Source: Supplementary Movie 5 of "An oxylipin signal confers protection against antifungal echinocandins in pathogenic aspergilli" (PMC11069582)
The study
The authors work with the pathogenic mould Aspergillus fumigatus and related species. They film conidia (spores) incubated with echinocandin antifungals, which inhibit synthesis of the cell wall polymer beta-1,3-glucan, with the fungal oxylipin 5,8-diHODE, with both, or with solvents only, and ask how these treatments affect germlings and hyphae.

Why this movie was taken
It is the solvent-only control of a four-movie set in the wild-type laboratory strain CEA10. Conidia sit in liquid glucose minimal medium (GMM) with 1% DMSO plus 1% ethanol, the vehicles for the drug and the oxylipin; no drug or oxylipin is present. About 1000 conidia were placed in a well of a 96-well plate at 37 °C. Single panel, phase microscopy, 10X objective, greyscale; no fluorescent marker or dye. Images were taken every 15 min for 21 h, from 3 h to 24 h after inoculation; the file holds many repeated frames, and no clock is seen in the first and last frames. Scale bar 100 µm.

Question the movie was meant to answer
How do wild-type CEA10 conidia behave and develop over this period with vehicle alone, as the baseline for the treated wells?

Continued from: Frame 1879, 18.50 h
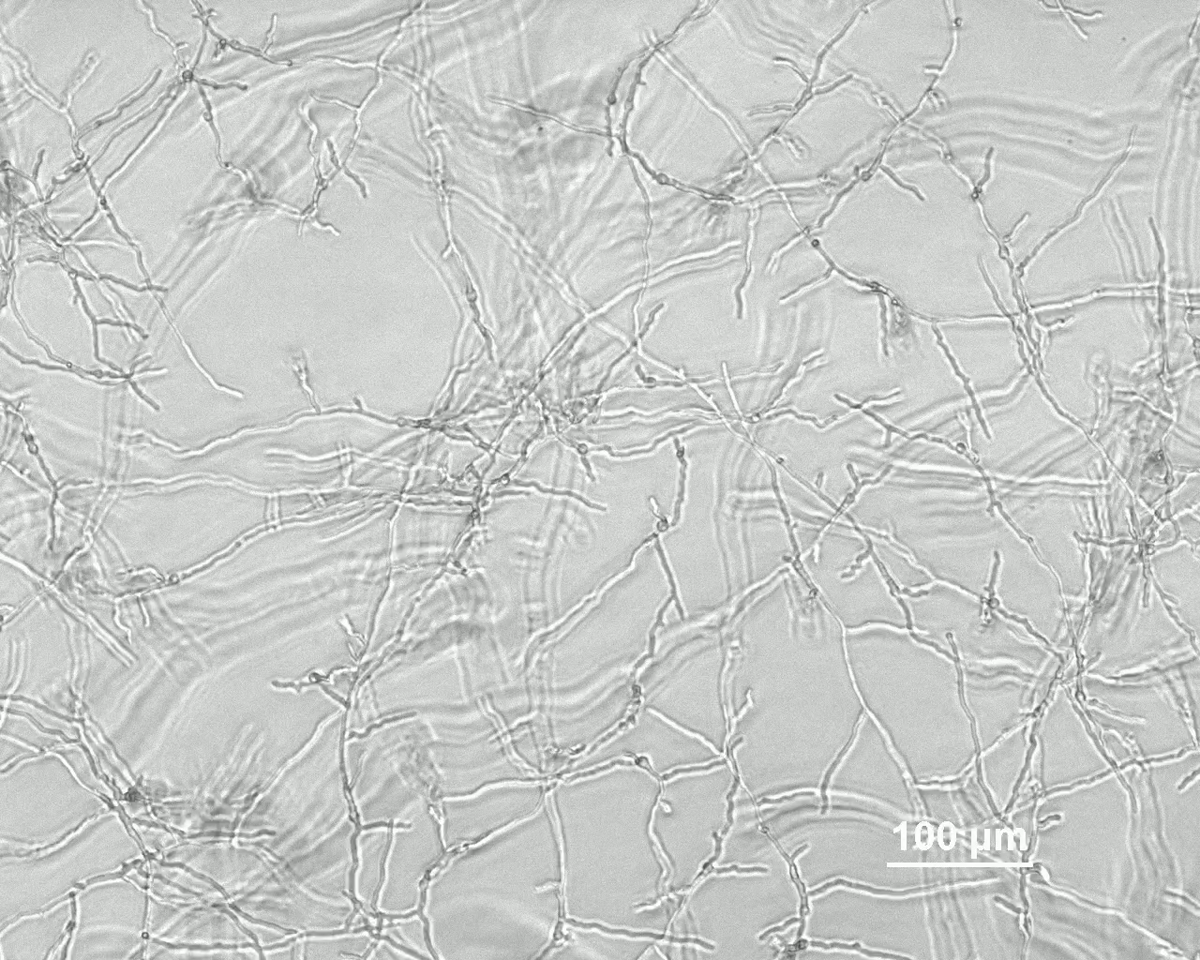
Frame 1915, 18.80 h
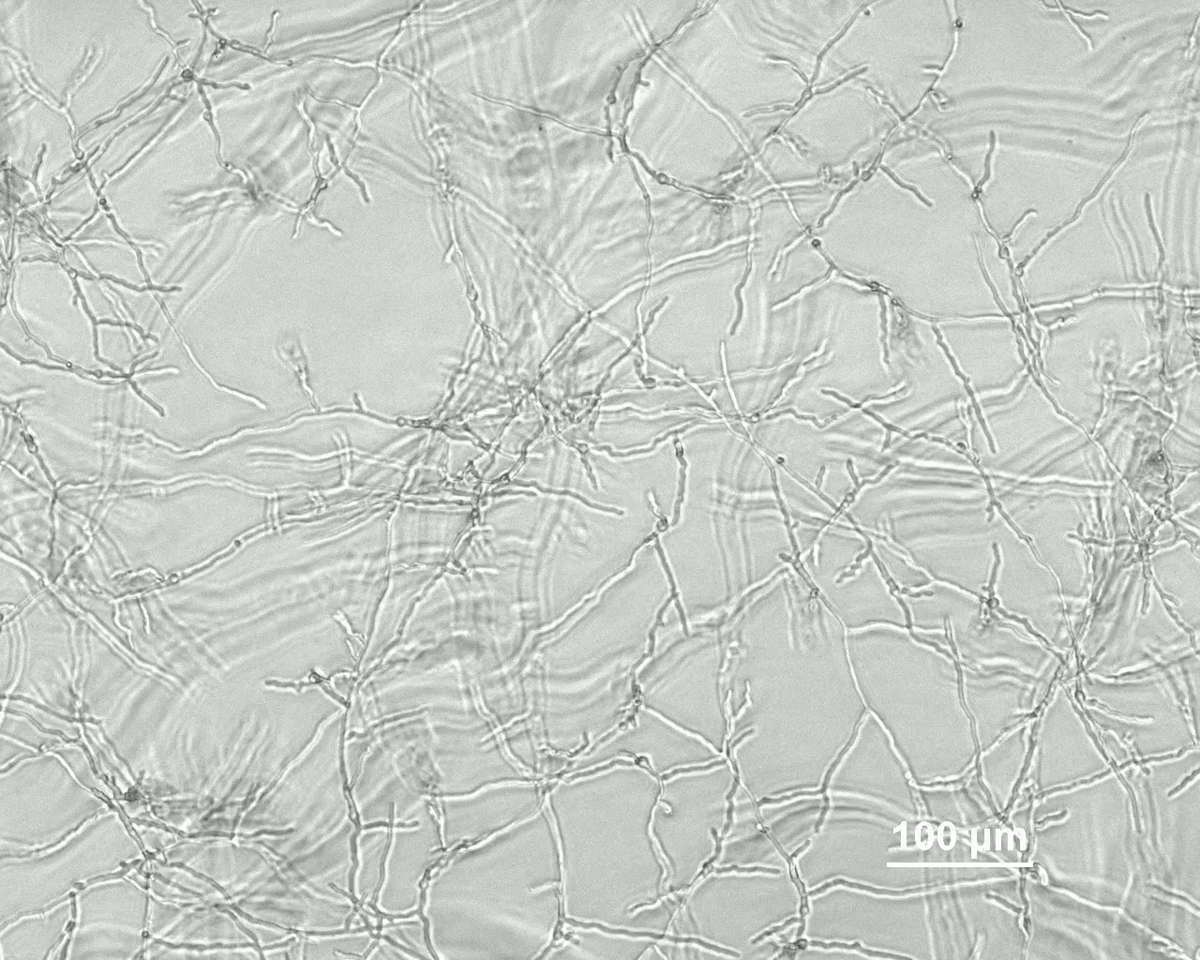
The mycelium keeps growing at its many apices, with no change of phase. This short interval contains only one new 15-min exposure, so the tips advance in one step and acceleration within it cannot be judged. The lone mid-field germling's lower tip gains about 11 µm (roughly 45 µm/h), a tip leaving the central cluster about 14 µm, and a hypha crossing the open area at left about 20 µm, near 80 µm/h. Short branches close to founding spores gain only about 5 µm and some stubs barely move, which supports unequal growth among apices. Established, free-running tips probably draw on longer stretches of vesicle-supplying cytoplasm, though upward growth would also shorten apparent advance.

Behind the tips, older segments hold their course and width, as expected where the wall has already stiffened. A thick lower-left hypha appears to jump farther, but its end is blurred, so tilt or drift may contribute. No lysis or general arrest is visible.

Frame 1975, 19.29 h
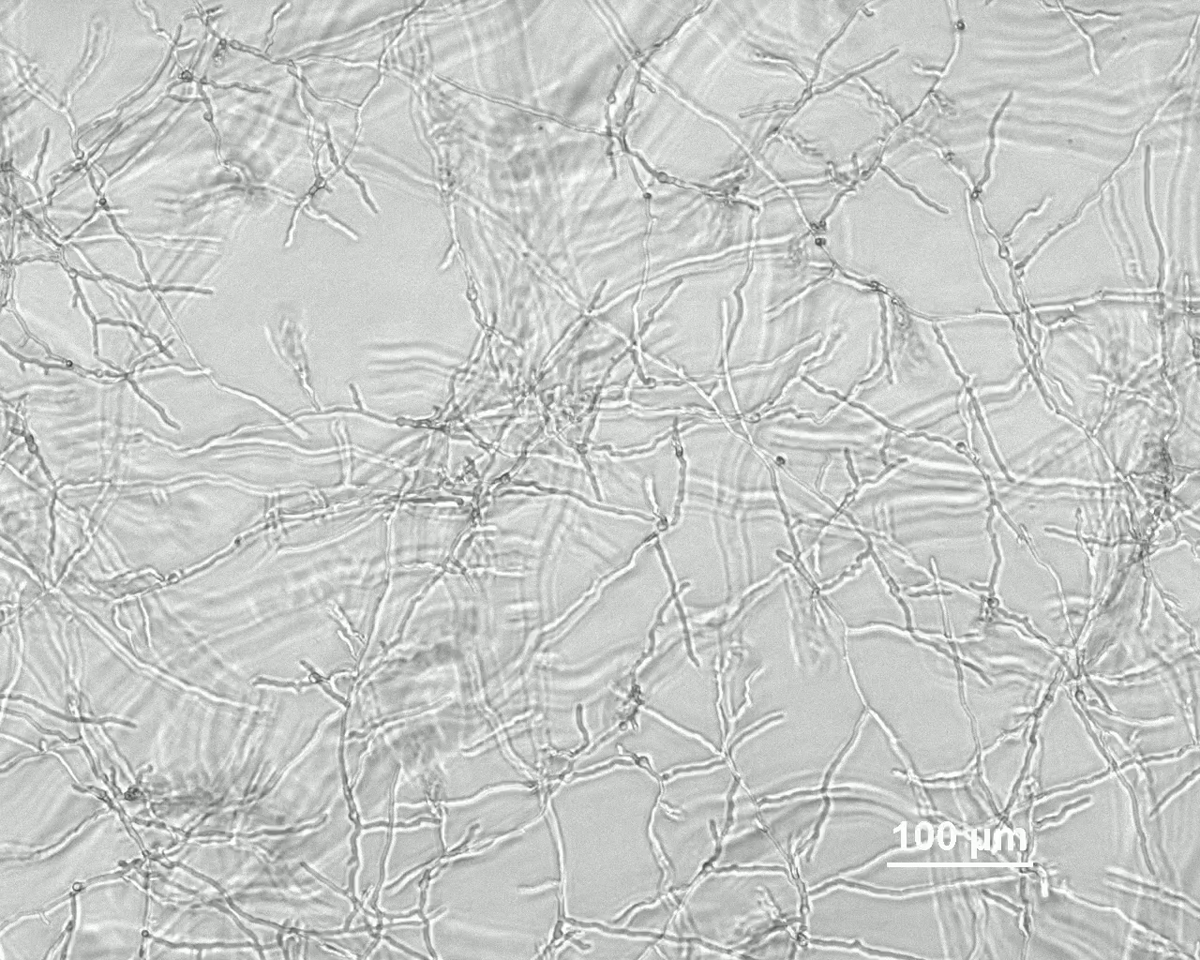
The mycelium keeps extending and filling in, and two new exposures now allow the tip rates to be checked. The thick lower-left hypha advances in two similar steps of roughly 33 µm each, near 130 µm/h, on a steady course with a clearer outline than before. This favours real apical growth over the tilt or drift I raised earlier, although its very end remains soft. The lone mid-field germling still advances at about 45 µm/h and the hypha crossing the open area at left at about 65, so apices differ several-fold under vehicle. Fast tips probably draw vesicles from longer lengths of cytoplasm.

Side branches also lengthen between neighbouring hyphae, while older segments largely keep their courses. Two small round bodies appear on or beside hyphae in the upper half, fully formed. They are probably late-settling conidia; no conidiophore is visible to suggest new sporulation. No lysis or general arrest is visible.

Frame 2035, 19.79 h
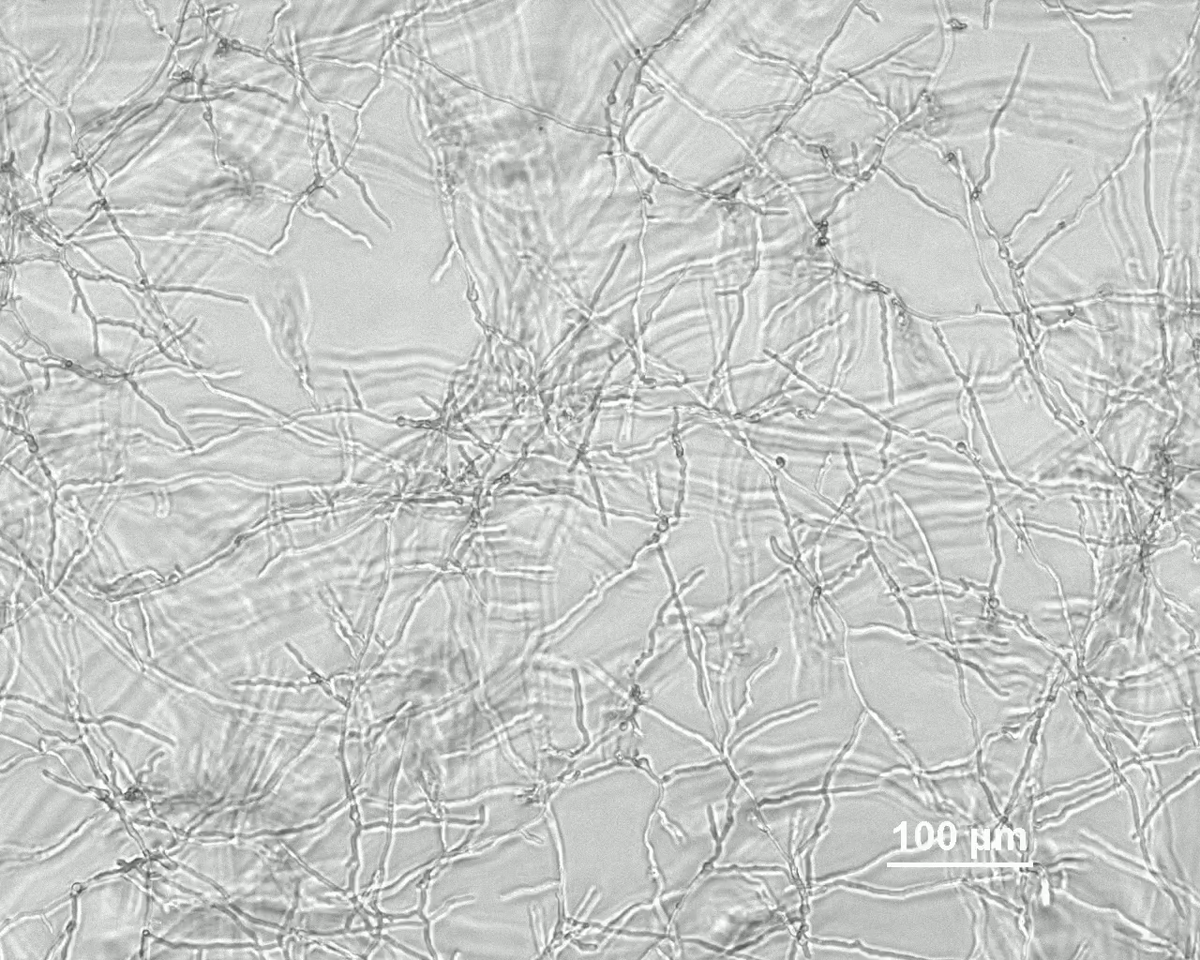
The mycelium is filling its remaining gaps by extension of existing apices and lengthening of side branches. Two new exposures separate the steps. The thick lower-left hypha advances again and now runs into the branched germling to its right, where its end can no longer be traced. The hypha crossing the open area at left passes over another hypha and continues toward the central cluster, showing no obvious arrest at the crossing; this projection cannot exclude contact or fusion.

Freer tips still differ: one at upper right gains about 38 µm in the half hour (roughly 75 µm/h), one entering the left clearing about 26 µm, and short branches bordering that clearing only 10 to 15 µm. Local vesicle supply probably limits the slower apices, although upward tilt could hide some growth. A side branch below the hypha leading left from the central cluster lengthens in successive exposures, so subapical segments remain active. Blurred bands also spread, fitting growth above the floor. No lysis is visible.

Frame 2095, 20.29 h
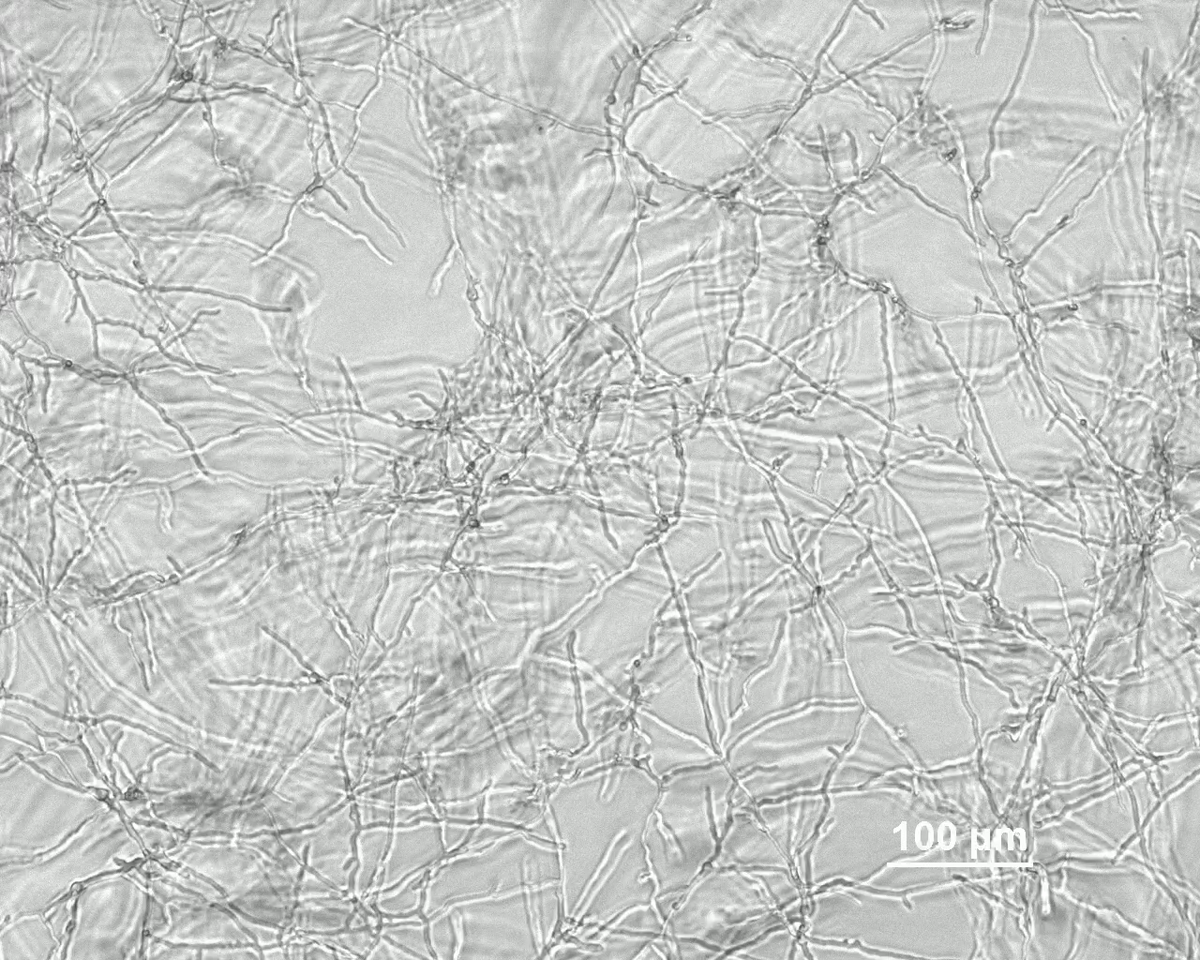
The mycelium is still extending at many apices, but growth also seems to be loading a mesh that is only partly anchored, so hyphae shift bodily. A tip in the gap at the lower centre gains about 40 µm (near 80 µm/h) over two exposures. Tips entering the left clearing add 20 to 25 µm, and one between that clearing and the lower-left hyphae adds about 20. The spread in rate among apices therefore persists.

At about 20.1 h, the lower edge of the central cluster rearranges in a single step: some segments sharpen and change position while others blur. The long shaft of the thick lower-left hypha fades in the same step. Settled walls do not regrow that quickly, so lifting or pulling by connected hyphae is likely, though a focus shift could contribute. This makes my 130 µm/h estimate for that hypha less secure. No lysis or general arrest is visible.

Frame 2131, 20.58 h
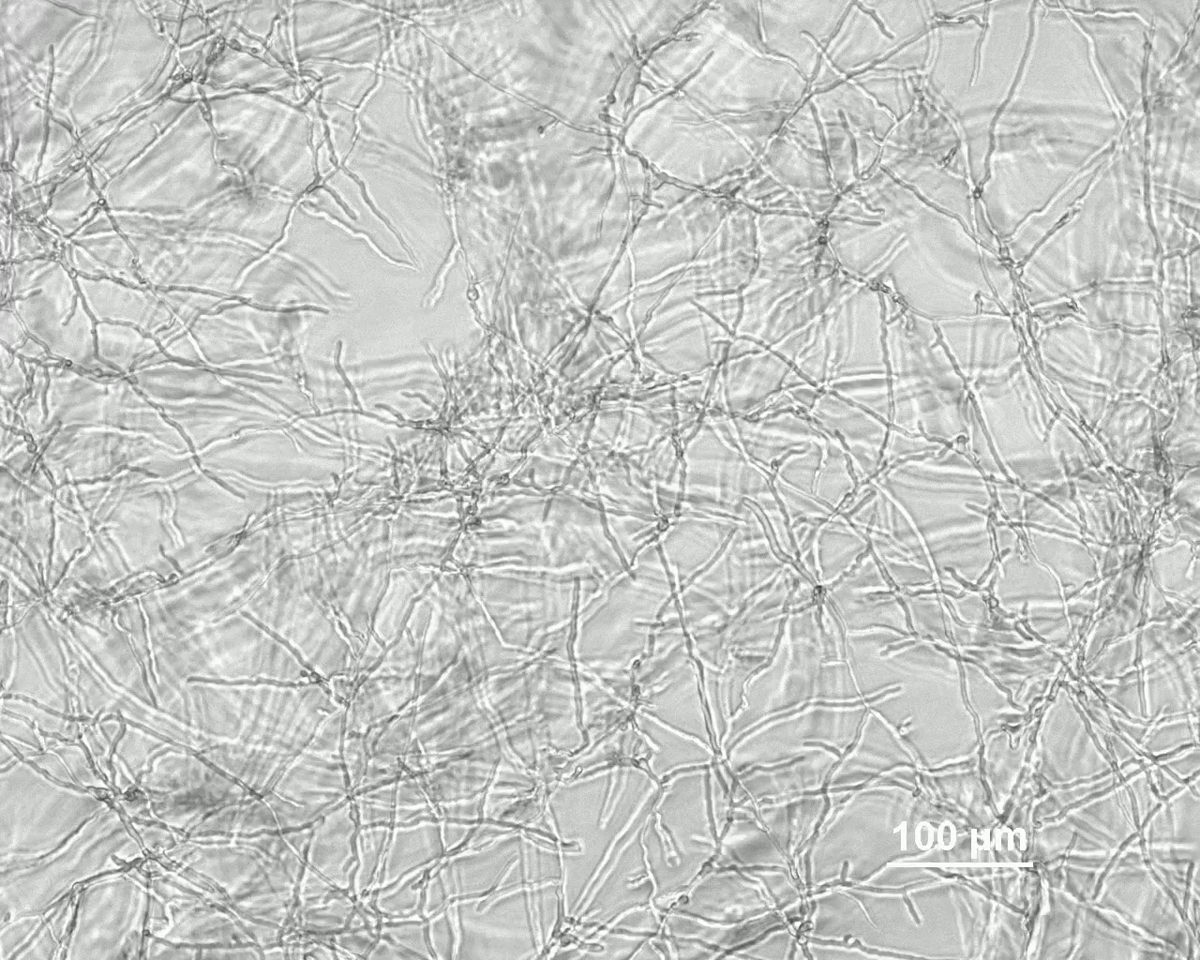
The mycelium keeps closing its clearings by apical extension, and two new exposures show similar advances for several tips. The hypha entering the left clearing gains about 14 µm and then about 11 µm, close to 50 µm/h. A hypha below it adds about 30 µm in total, and one crossing the gap below the mid-field germling adds a similar amount. This steadiness fits continuous vesicle supply to each apex.

At the upper edge of the left clearing, two neighbouring branches gain nearly 20 µm or less, and their tips end close together. They were already on converging courses, so chance can explain the meeting; neither attraction nor fusion can be judged.

The mesh shifts again at about 20.58 h: the broad hypha slanting below the central cluster disappears from its previous course while nearby segments sharpen elsewhere. This supports bodily movement of a loosely anchored network, although a focus change may contribute. No lysis or general arrest is visible.

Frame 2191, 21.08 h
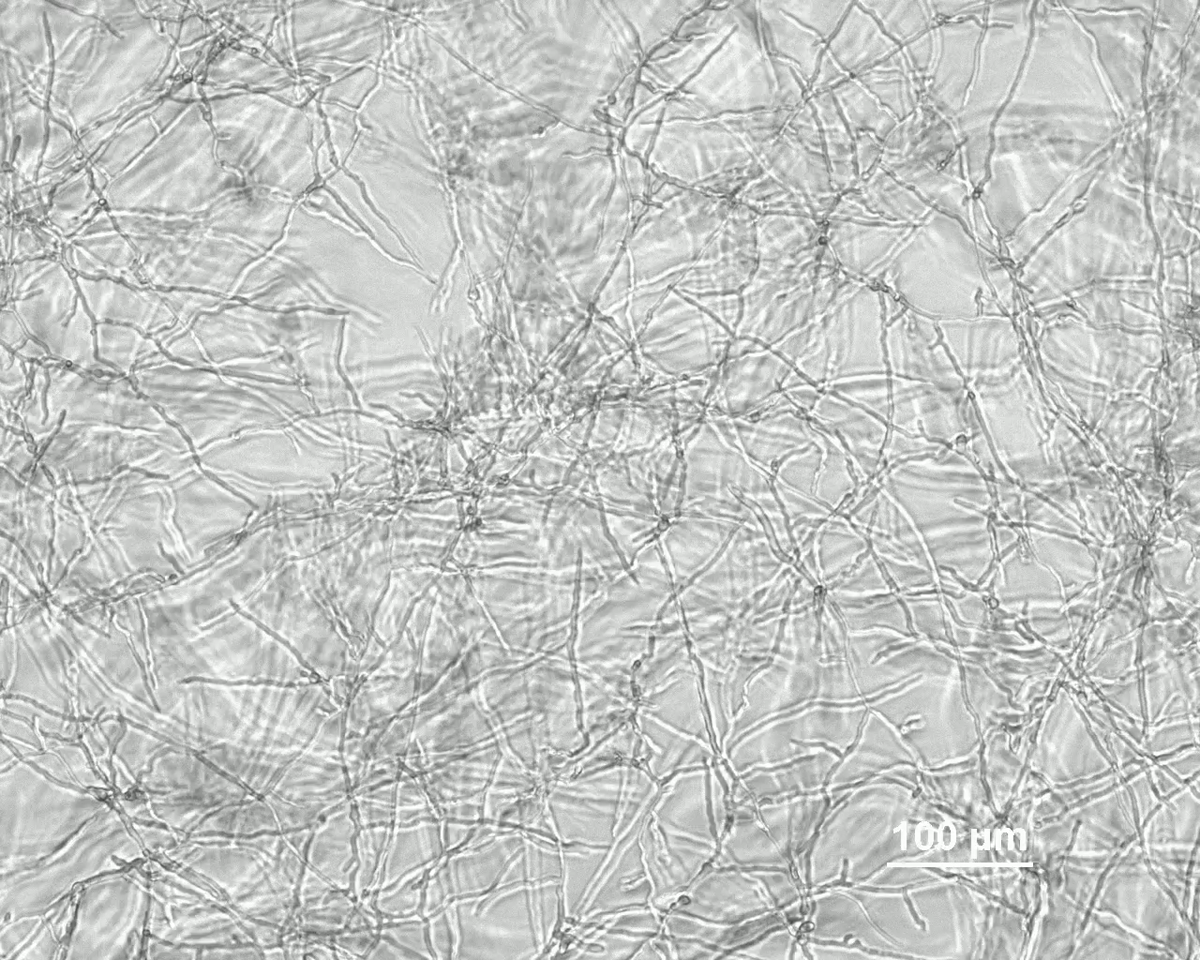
The mycelium abruptly stops filling its clearings: tips still advance in the first of two new exposures, then slow sharply by about 21.08 h. Over the half hour, one of the two neighbouring branches in the left clearing gains about 15 µm and almost reaches a hypha descending from the opposite side. A branch rising from the clearing's lower edge gains about as much, mostly in the first step. The two arms of the lower-left branched germling, which had been adding about 8 to 10 µm per exposure, add little more than half of that in the whole interval and then nearly stop.

In the last step, change across the field falls by roughly a third to a half, in the sharp hyphae and in the soft bands above them. Slowing is therefore not confined to the few apices I can follow, and tips turning upward do not explain it. A shared limit, probably oxygen or nutrients falling as biomass rises, fits such a near-synchronous drop better than vesicles being split among more apices, but the movie reports neither.

Some hyphae still move bodily: a curled segment at lower left, steady until then, loses its sharp outline in the last exposure. No lysis is visible, and crossings still cannot reveal fusion.

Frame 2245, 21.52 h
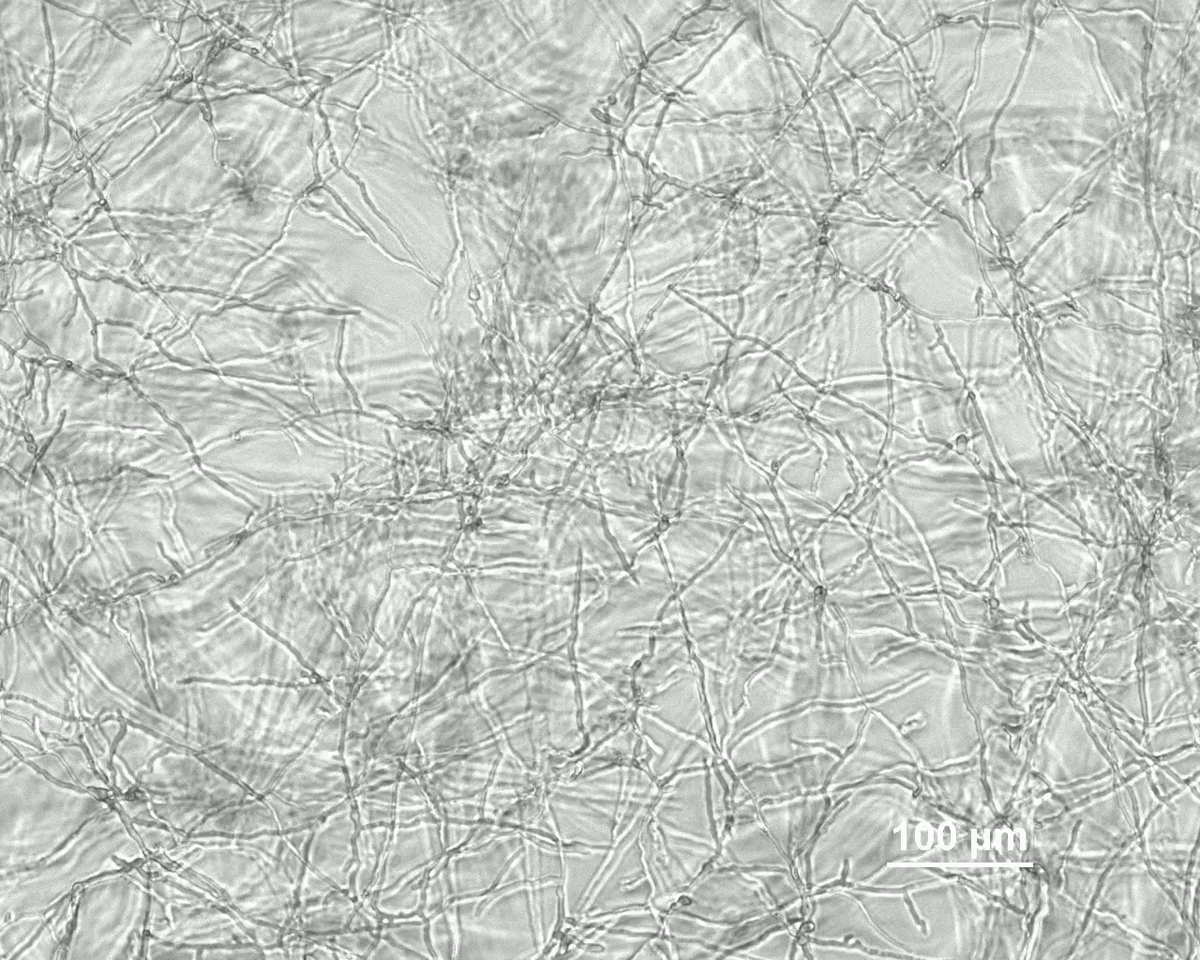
The mycelium stays in the slow state it has just entered, with only one new exposure to judge. In the left clearing, one of the two neighbouring branches creeps a further 3 to 4 µm and now lies against the hypha descending from the opposite side, although contact or fusion cannot be judged. The hypha projecting into the same clearing is the clearest exception, gaining about 7 µm, near 30 µm/h. The two sharply focused ends left of the lower-left branched germling hold their positions, and branch ends at the lower right advance by a few micrometres at most. These ends stay sharp, so turning out of focus explains them poorly, and real slowing of wall delivery at the apex is more likely.

Near the lower-left hub, a curled segment is sharply outlined again. The blurring I noted at 21.08 h was therefore reversible, fitting a hypha that shifted in depth, or a focus change, rather than damage. Most other segments keep their courses, and the soft bands above also change much less than before 21 h. No lysis is visible.

